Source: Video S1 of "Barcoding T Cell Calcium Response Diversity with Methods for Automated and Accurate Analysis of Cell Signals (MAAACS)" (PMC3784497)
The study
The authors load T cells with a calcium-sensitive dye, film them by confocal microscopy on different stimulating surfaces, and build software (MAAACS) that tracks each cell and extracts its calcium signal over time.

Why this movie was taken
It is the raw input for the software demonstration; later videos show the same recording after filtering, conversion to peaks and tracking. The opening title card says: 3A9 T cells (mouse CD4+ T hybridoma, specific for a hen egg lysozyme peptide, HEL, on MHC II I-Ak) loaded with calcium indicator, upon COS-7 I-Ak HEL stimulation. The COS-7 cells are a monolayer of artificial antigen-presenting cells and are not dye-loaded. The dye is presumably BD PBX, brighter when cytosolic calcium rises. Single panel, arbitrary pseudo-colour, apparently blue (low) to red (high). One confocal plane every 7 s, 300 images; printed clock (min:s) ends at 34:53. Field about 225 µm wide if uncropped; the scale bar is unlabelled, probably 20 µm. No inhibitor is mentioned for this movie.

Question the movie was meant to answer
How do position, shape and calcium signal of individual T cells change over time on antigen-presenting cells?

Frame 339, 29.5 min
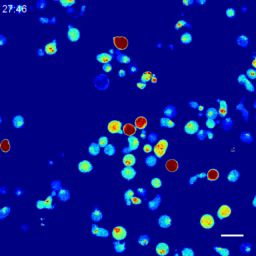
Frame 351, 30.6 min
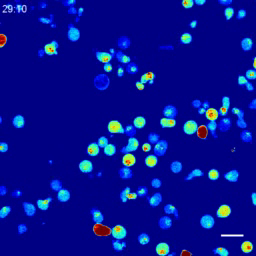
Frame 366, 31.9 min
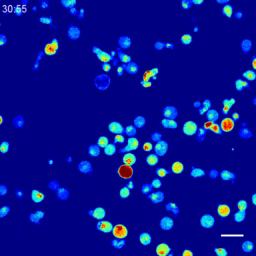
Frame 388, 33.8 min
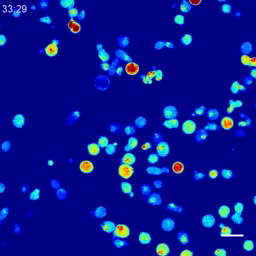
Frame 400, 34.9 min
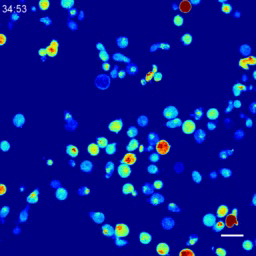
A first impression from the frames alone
A stationary cell nearly disappears after each of three calcium rises. The cell is dim at 26:50, saturated at 27:46 and (from the notes) barely visible at 28:35. It recovers, rises at 30:55, dims by 31:37, saturates at 33:01-33:29 and is almost invisible at 34:39-34:53. It keeps a round outline and hardly moves. Established: plasma-membrane calcium pumps in T cells change activity with a lag of tens of seconds. Inference: pumping that outlasts entry drives cytosolic calcium below rest, perhaps with a refractory period. A repeated lift out of the confocal plane after each spike is the main alternative and would itself be an interesting calcium-linked shape change.

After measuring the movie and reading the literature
One T cell's calcium signal dips after spikes
In one T cell, after each of four bursts of calcium signal the glow briefly fell below its level before the first burst while the cell kept its full outline, which suggests, but does not prove, that its internal calcium dropped below its earlier level for tens of seconds.

The tests that would settle the cause cannot be run here: no pump blocker, no second dye, no z-stack, no movie without antigen. What follows is one well-measured cell and a weaker population count.

The cell sits at 46-53 before its first burst, saturates for several frames, then falls to 9.7 at frame 347. It is back at 113 by frame 353. There are four main rises, not three, and 4 of 4 are followed by a level below the starting one (9.7, 17, 26, 17). Measured against the cell's own earlier floor of 30-33, which includes its dim landing, 3 of 4 are below 0.7.

It does not look like a cell lifting out of the optical section. Fitted at its own half-height, the radius is 5.1-5.6 px in the troughs against 4.8-5.0 before. The edges are softer, up to 1.4 px, so a slight shift is not excluded. The field as a whole does not dim, and two re-renderings of the same recording show the same fall; those are not repeats.

Other cells give mixed evidence. Across 122 spikes in 47 tracks the median trough equals the earlier floor (0.99). Dips below 0.7 follow 26 of 122 spikes, against 6% of spike-free windows, and occur in 20 of 47 cells. But only 6 of those 26 events keep a fitted radius, two of them from this cell, so focus and shape change are not excluded for the others. A few look convincing by eye. I claim the full-outline dip for this cell only.

The favoured reading is that calcium removal outlasts entry. T-cell surface pumps are reported to gain about fourfold activity over tens of seconds, but linking them to this dip is inference; uptake into stores or closing of entry would look alike. The main rival is that the starting level was already raised after landing. Depth does not follow spike size in order, and the fall is not strictly constant-rate. A refractory period is not supported. Fold change in calcium cannot be stated with a one-colour dye and unknown offset.

The source paper does not discuss dips in the passages returned. Its Fig 2B plots a different cell falling to about 0.75-0.8 of baseline between spikes, unremarked; Figs 5-7 and S1 cannot show it. Figs 1, 3 and 4 were not opened. The nearest opened paper is PMC11234650; the key older Jurkat papers were not reachable. I score it a new case of a known kind, of modest interest.

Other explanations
1. Raised starting level: the cell was mildly active after landing and the trough is nearer true rest, about 22%. For: signal crept from about 30 to 62 and back to 48 over frames 275-330; the trough at 372 is close to the earlier floor. Against: spike-free tracks have median 57 and 5th percentile 34, so a full disc at 10-17 is unusually low; loading differs between cells, so not decisive.
2. Partial lift out of the confocal plane, about 9%. Against: radius unchanged or larger in all troughs, little drift after frame 346. For: softer edges, about 5 px movement during the first fall. For other cells in the film this rival is not excluded (20 of 26 events lose or fail the radius fit). Swelling (about 10% in radius) could dilute dye by about a quarter, too little for the deepest dip.
3. Dye loss, bleaching, about 2%. Against: later return to saturation; stable dye in Fig S1B.
4. Colour-map or compression artefact, about 2%. Against: S3 and S7 agree.
5. Uptake by ER or mitochondria, or abrupt shutting of entry, instead of surface pumps: inside the undershoot reading and inseparable here.

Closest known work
Nearest opened: PMC11234650 (passages): PMCA and CRAC entry; cites roughly fourfold pump modulation over tens of seconds in Jurkat cells. Same: slow calcium-driven pump activity in T cells. Differs: return to rest or a plateau, no fall below rest in the passages returned. What is left as new: a below-baseline dip between antigen-driven spikes in one 3A9 cell.
PMC3776162 (passages): T-cell model with 50 s pump delay; overshoot at onset, no undershoot passage.
PMC10641176 (keywords): antigen-induced oscillations in Jurkat; no undershoot or PMCA passage returned.
PMC7084896 (passages): calcium and voltage oscillations in murine T cells at the synapse; no undershoot passage.
PMC5747518, PMC7066920 (title and abstract only), not opened.
From memory, not found by search: Bautista, Hoth and Lewis 2002 on delayed PMCA modulation in human T cells, which may already show undershoots.

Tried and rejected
Focus loss for this cell (radius and edge fit; edges somewhat softer). Field-wide dimming. Colour-map artefact. Generality: rejected as a rule (median 0.99) and unproven as a minority (6 of 26 events keep radius). Scaling with spike size: rejected (troughs not in order of peaks). Strictly constant-rate fall: rejected (decrements shrink). Refractory period: rejected. Fixed-threshold area as a focus test: rejected because it shrinks with dimness. tr14 rejected as an example: shrank first, never recovered.

